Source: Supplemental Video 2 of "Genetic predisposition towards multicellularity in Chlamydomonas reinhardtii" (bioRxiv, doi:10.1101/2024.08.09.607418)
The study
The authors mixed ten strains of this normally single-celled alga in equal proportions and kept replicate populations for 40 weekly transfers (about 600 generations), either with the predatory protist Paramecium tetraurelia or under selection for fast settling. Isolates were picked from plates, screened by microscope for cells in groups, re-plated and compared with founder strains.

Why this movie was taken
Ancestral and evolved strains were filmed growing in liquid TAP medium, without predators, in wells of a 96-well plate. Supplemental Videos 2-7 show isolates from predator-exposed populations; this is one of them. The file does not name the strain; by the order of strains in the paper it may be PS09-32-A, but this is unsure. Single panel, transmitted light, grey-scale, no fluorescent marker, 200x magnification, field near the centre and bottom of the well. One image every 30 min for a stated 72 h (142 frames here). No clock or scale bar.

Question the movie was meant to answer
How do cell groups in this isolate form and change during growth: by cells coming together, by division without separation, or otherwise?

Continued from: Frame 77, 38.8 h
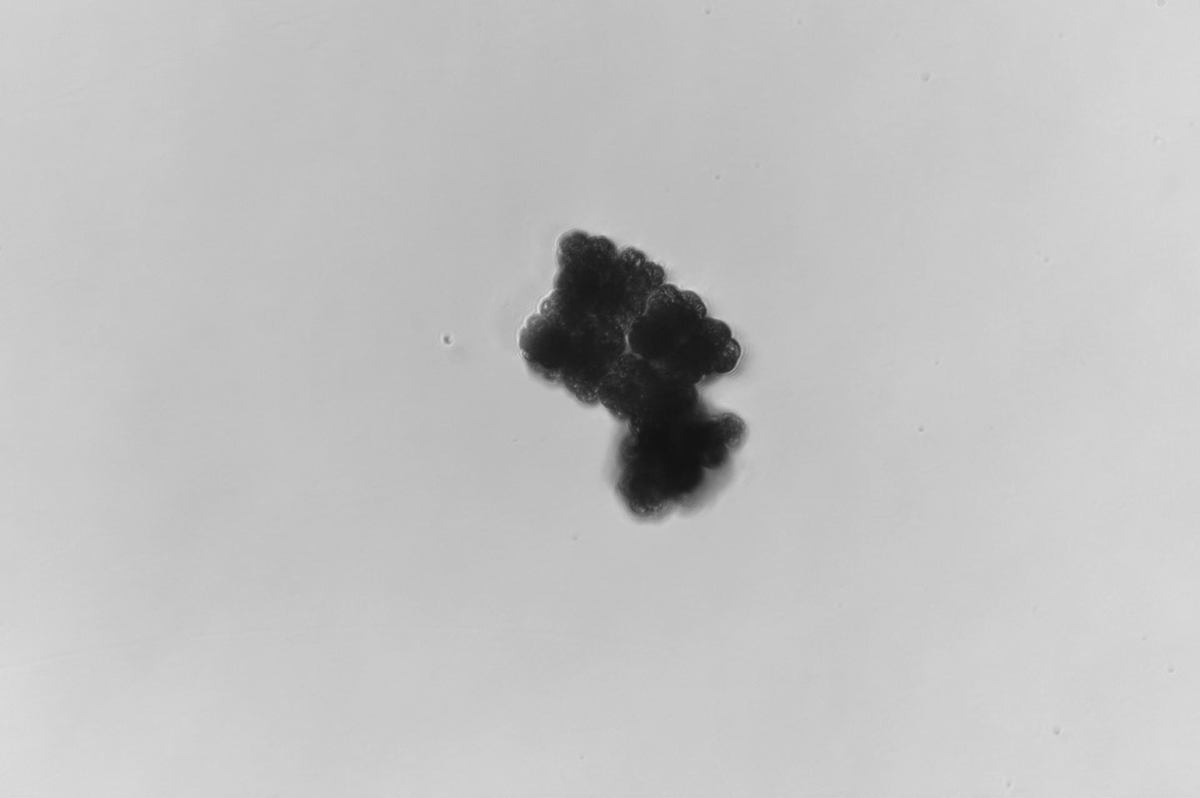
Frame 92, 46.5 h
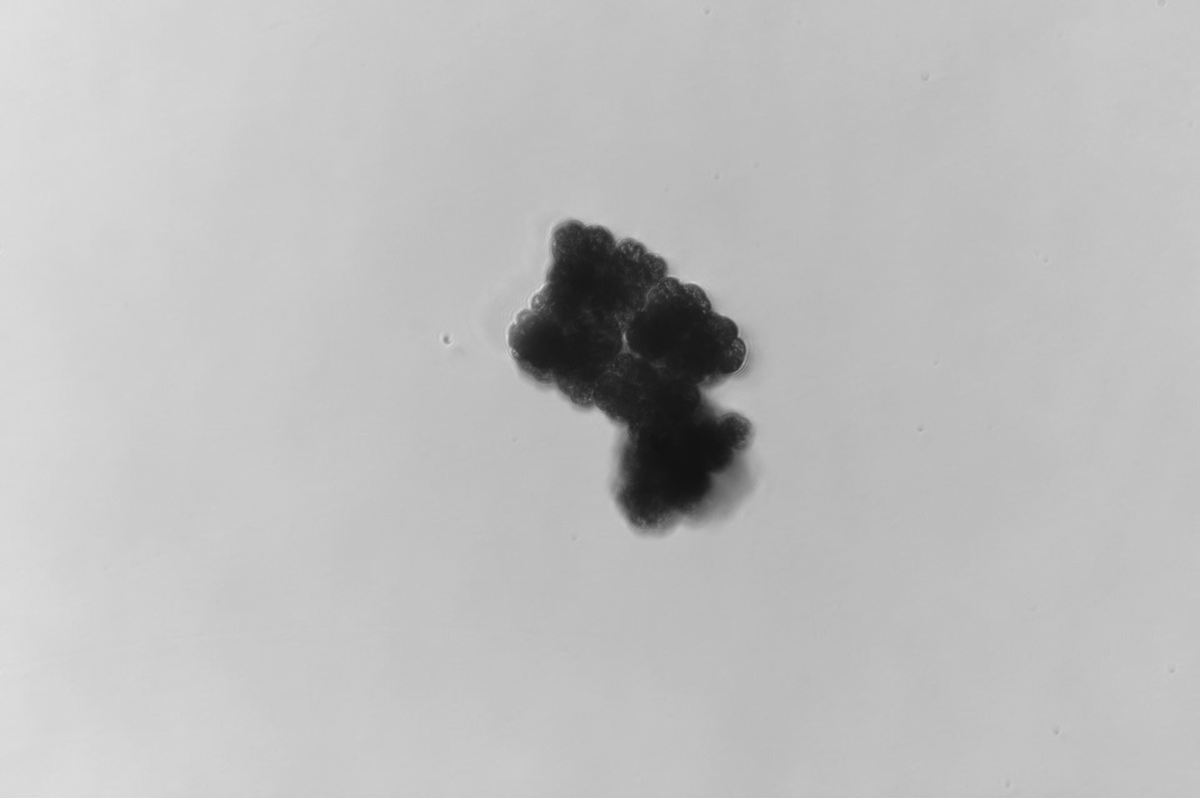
The attached cells keep adding biomass, and the group gains about 8% in length and width in eight hours, slightly less than in the previous interval. If depth follows, volume is up about 1.3-fold, and roughly fivefold since the start. The lower lobe's out-of-focus fringe widens gradually on its outer side, with no sudden arrival. Cells at another depth are therefore probably growing too, which lends some support to the depth assumption, although tilting could contribute.

The lobes bulge outward but keep the same neighbours, central gap and neck, so the cell-cell links still stretch or are renewed fast enough to accommodate growth without fragmentation. Rim units remain rounded and granular and go on widening roughly with the group, instead of being replaced by small free cells. Growing packets that hold their daughters thus remain the best explanation, but no cleavage is resolved, and whether wall or matrix holds the daughters together cannot be told. No cell is seen joining or swimming free.

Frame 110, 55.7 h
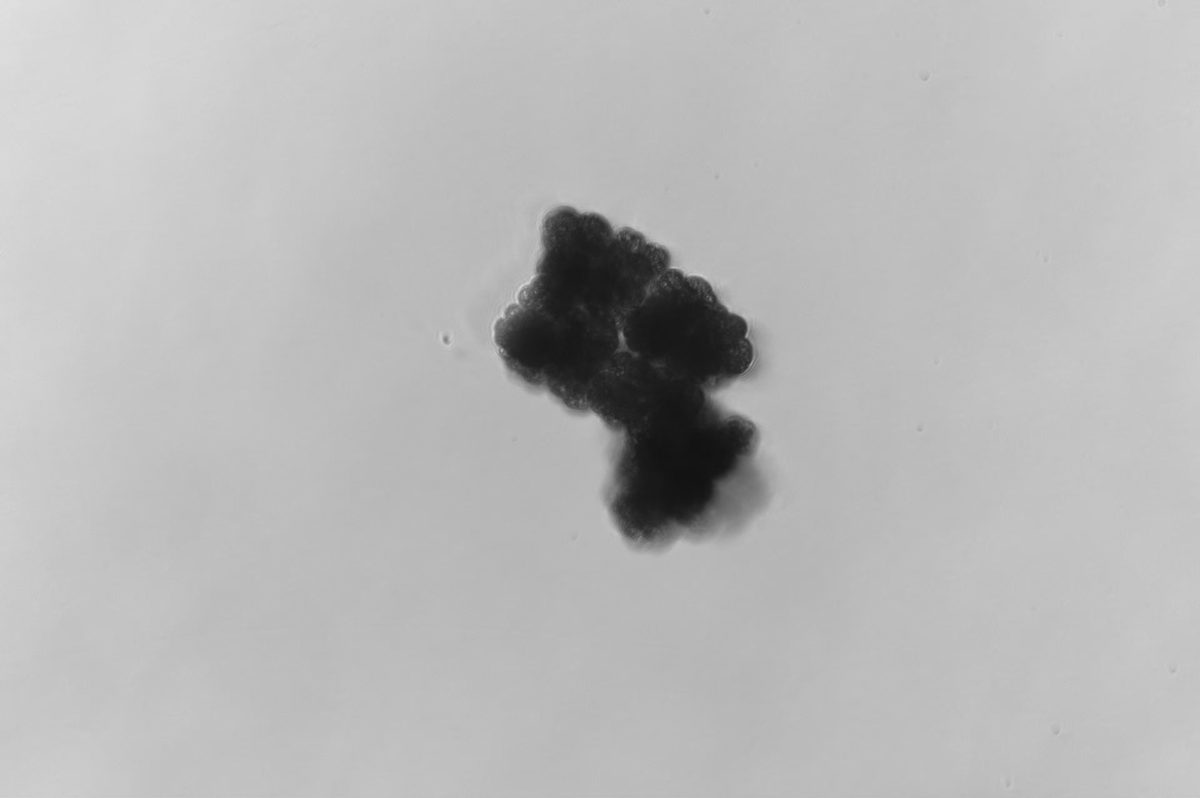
The attached cells keep growing, but the relative rate has eased. Length and width rise about 9-10% in just over nine hours, compared with 12-13% in each of the two nine-hour intervals between 11.7 and 30.1 h. If depth follows, volume is up about 1.3-fold here and roughly sevenfold since the start, with a current doubling time near 23 hours instead of about 18-19.

The group has advanced outward by nearly the same distance per hour since about 20 h. This pattern would fit growth increasingly confined to well-lit, well-fed outer cells, so my 30.1 h doubt about shading or nutrient limitation now looks premature. Acetate depletion or ageing culture conditions could also contribute.

Expansion remains smooth, with no cell joining or leaving, and the neck to the lower lobe holds. The rim units have roughly kept pace: those that can be followed are now about twice their starting width, some about three times as wide as single cells in the companion movie of the presumed ancestor. So large a unit is hard to explain as one undivided cell, so much of the added biomass probably lies in daughters retained inside these packets, although no division is resolved.

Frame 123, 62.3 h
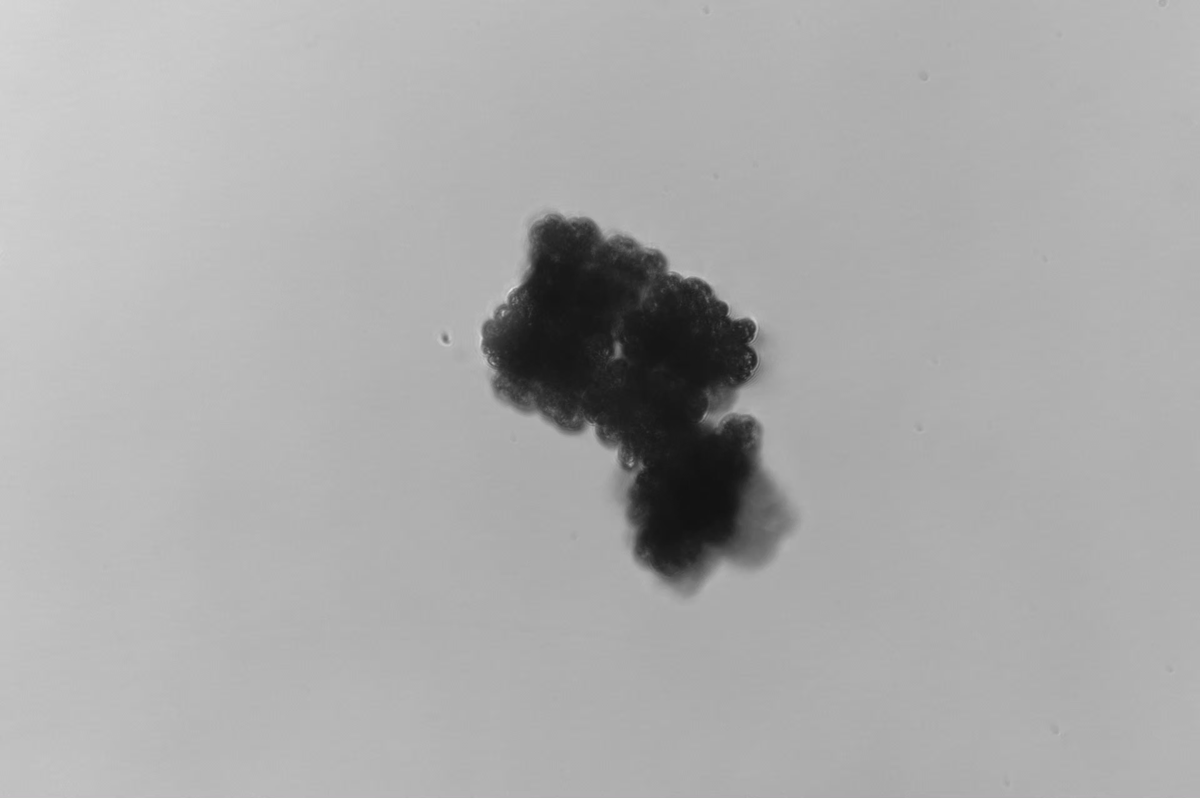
The group is now rearranging as well as growing, and it does so in abrupt slips. Upper-lobe growth stays gradual, with about 6-7% more width in 6.6 h. Between 57.2 and 57.7 h the whole group tips slightly: all lobes shift the same way, the lower one farthest, and the far edge of the upper lobes blurs. The lower lobe then swings sideways in two jumps, at 60.8-61.3 and 61.8-62.3 h, each a little under a cell's width and each complete between two images, with almost no sideways movement between them. The upper lobes and a speck on the well floor barely move sideways, so the lobe is turning on its neck. A notch opens, exposing rim cells beside it. Since the dark core of that lobe hardly widens, total length no longer measures growth cleanly.

Growing cells packed around the neck probably load the links until one yields or slips; settling under the lobe's own weight after the tip is an alternative. In snowflake yeast, tension among cells rises as clusters grow until a connection breaks and frees a propagule (PMC4309424). This could be a first step toward that, but the neck still connects the lobes and nothing has detached.

Several rim cells now show pale centres within dark borders, perhaps daughters around a shared space or the pyrenoid, although tilt has changed which cells are in focus. No cell arrives or swims free, so retained daughters remain favoured.

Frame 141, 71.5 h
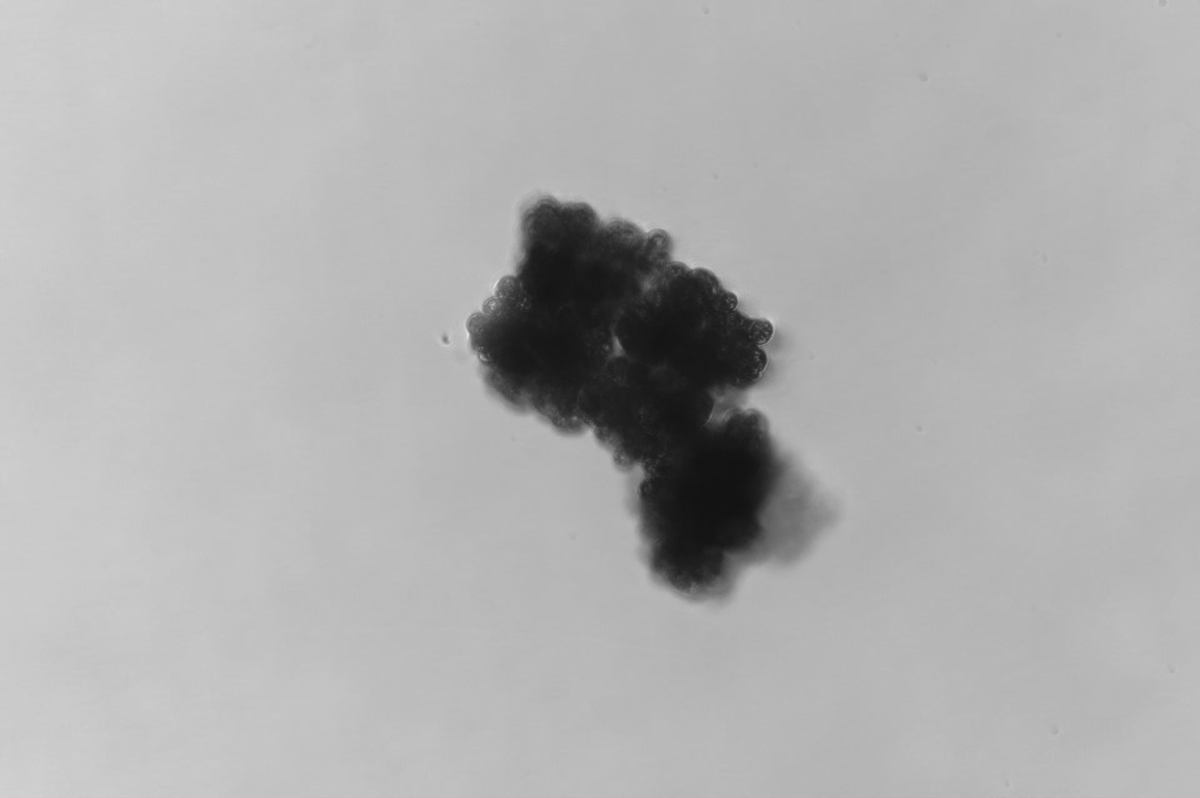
The attached cells keep growing from within, and the lobes stay joined. The upper lobes widen by about 10-11% in nine hours, close to the eased rate at 55.7 h. Their far edge advances unusually fast between about 65 and 68 h, probably because the group partly rocks back from its earlier tip, so length is a poorer guide. With the same depth assumption, the group has reached roughly elevenfold its starting volume, or about three and a half doublings.

The lower lobe's abrupt jumps are not repeated. It creeps outward with its neck intact and goes out of focus, while its deeper fringe advances farther, probably through growth combined with tilting. Nothing detaches, so the earlier swing relaxed or rearranged the links without producing a propagule in this time.

Some rim units bulge outward more, as enlarging mothers or walled packets of daughters would. One at the tip farthest from the tilted edge rounds up against a pale seam, with several pale patches inside, yet stays attached. No cleavage or hatching is resolved. Across the sampled frames no cell is seen joining or swimming free. The movie therefore supports clonal growth with daughters retained, probably by wall or matrix, over aggregation, without directly showing division.

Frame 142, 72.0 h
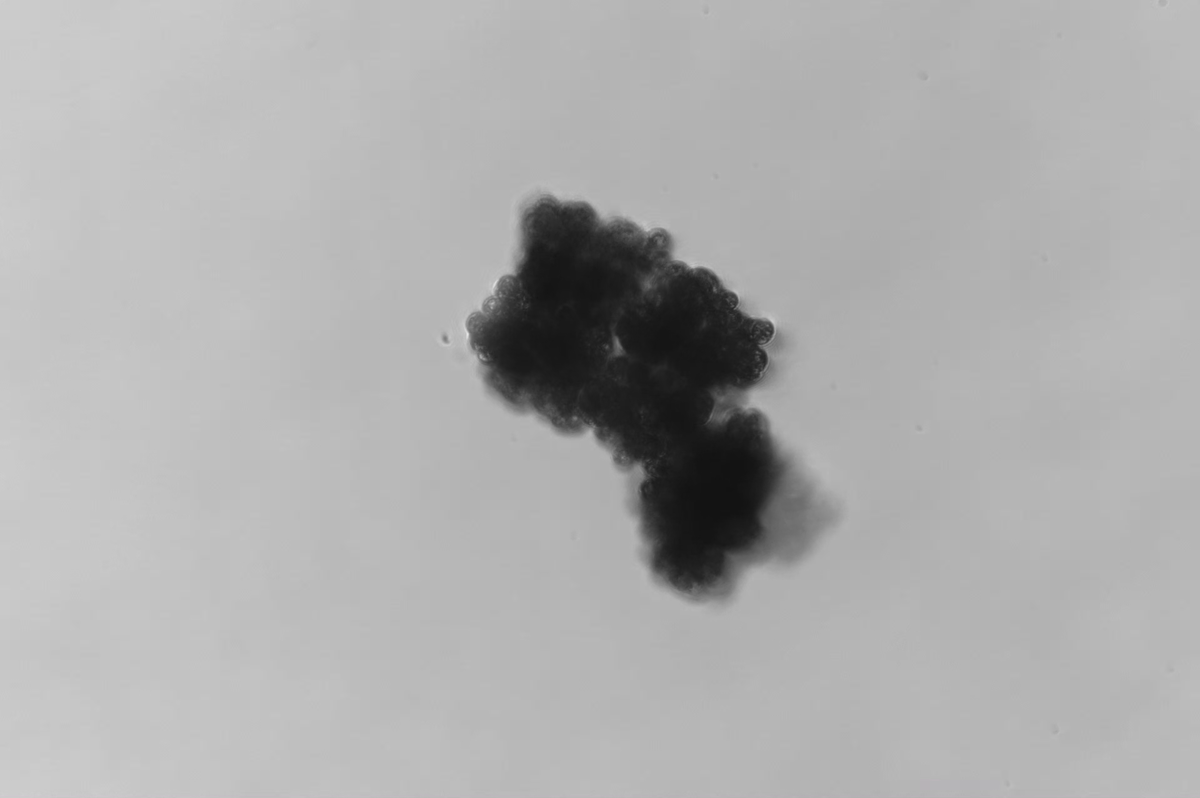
The group does not visibly change in this last half hour. Its rim cells keep their places and outlines, the neck still joins the lower lobe, and the deeper fringe moves no more than frame-to-frame variation. At the recent rate, the attached cells would add only about 0.5% to the group's length, so growth may continue undetected. No mother cell visibly cleaves or hatches, and the tiny speck beside the rim stays put, so it is not a cell being recruited.

The movie therefore ends with one intact group that has enlarged from within for three days without visible recruits, free daughters or fragments. That supports division with retained daughters as the way it grows, but how it was first founded lies before the movie. Following a single cell through division, or staining the walls, would test whether unhatched mother walls or extra matrix hold it together.

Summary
*Chlamydomonas* normally grows, divides several times inside its mother wall, then digests the wall and releases swimming daughters. Here an already formed group of at least a few tens of rounded units enlarged for 72 h without visible release. Between 0 and 55.7 h its lobes expanded gradually around the same neighbours and central gap. Length and width rose 12-13% per nine hours between 11.7 and 30.1 h, then 9-10% in the nine hours to 55.7 h. At 57.2-57.7 h the whole group tipped slightly, and at 60.8-61.3 and 61.8-62.3 h the lower lobe jumped sideways on its neck without detaching. Growth continued to 72.0 h at about the eased rate.

If depth scaled with width, volume rose roughly elevenfold, about three and a half doublings at 20-21 h each. Rim units widened in step with the group, to about twice their starting width by 55.7 h and about three times the width of single cells in the presumed ancestor's movie. They are therefore probably packets in which cells divided and stayed enclosed. No cell or clump was seen joining, swimming free or breaking off. Cleavage, hatching and the material joining the cells were not resolved.

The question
The movie answers partly. Growth of this group is best explained by division without separation. The frames at 0.0, 11.7, 38.3, 55.7 and 72.0 h show one mass expanding from within, with a recognisable lobe arrangement, enlarging rim packets and no visible supply of free cells. The unchanged half-hour pairs also show no recruitment. Aggregation is therefore unlikely as the main source of growth, although fast swimmers could be missed between images.

The movie does not show how the group was founded, because it is multicellular at 0.0 h. It shows no resolved division or completed fragmentation; the jumps at 60.8-62.3 h are only a rearrangement. One group cannot represent the whole isolate.

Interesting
1. The lower lobe moved in two abrupt jumps between 60.8 and 62.3 h, after long, smooth growth and a small tip of the whole group. Crowding strain may have made weak links slip, a possible step toward propagules, as tension breaks clusters in snowflake yeast (PMC4309424). The movement is clear, but its cause is uncertain: tilting or settling could do it. Longer three-dimensional imaging with wall staining, plus gentle shear, would test this.

2. The group doubled in about 18-19 h early and about 23 h by 55.7 h. By the same kind of estimate, settled cells in the presumed ancestor's movie doubled in about 12-17 h, though that sample is small. Inner cells may be shaded or underfed, or the medium may be ageing. Against simple diffusion limits, oxygen stayed nearly uniform in *Chlamydomonas* colonies about 200 micrometres across (PMC12306439). The slow expansion is fairly sure, the cause is not. Comparing groups of different sizes in fresh medium, with sectioning or cell-cycle and viability markers, would separate these.

3. Lobes, their gap and single rim packets persisted for most of the 72 h, and no daughters were seen escaping. Each lobe may descend from one packet held by unhatched walls or matrix. In other work, *Chlamydomonas* lacking certain wall-degrading metalloproteinases forms such palmelloid groups (PMC11638089). Persistence is clear, lineage and mechanism are guesses. Mixing differently labelled cells would test clonality, and adding hatching enzyme (sporangin) or gametolysin would test wall retention.

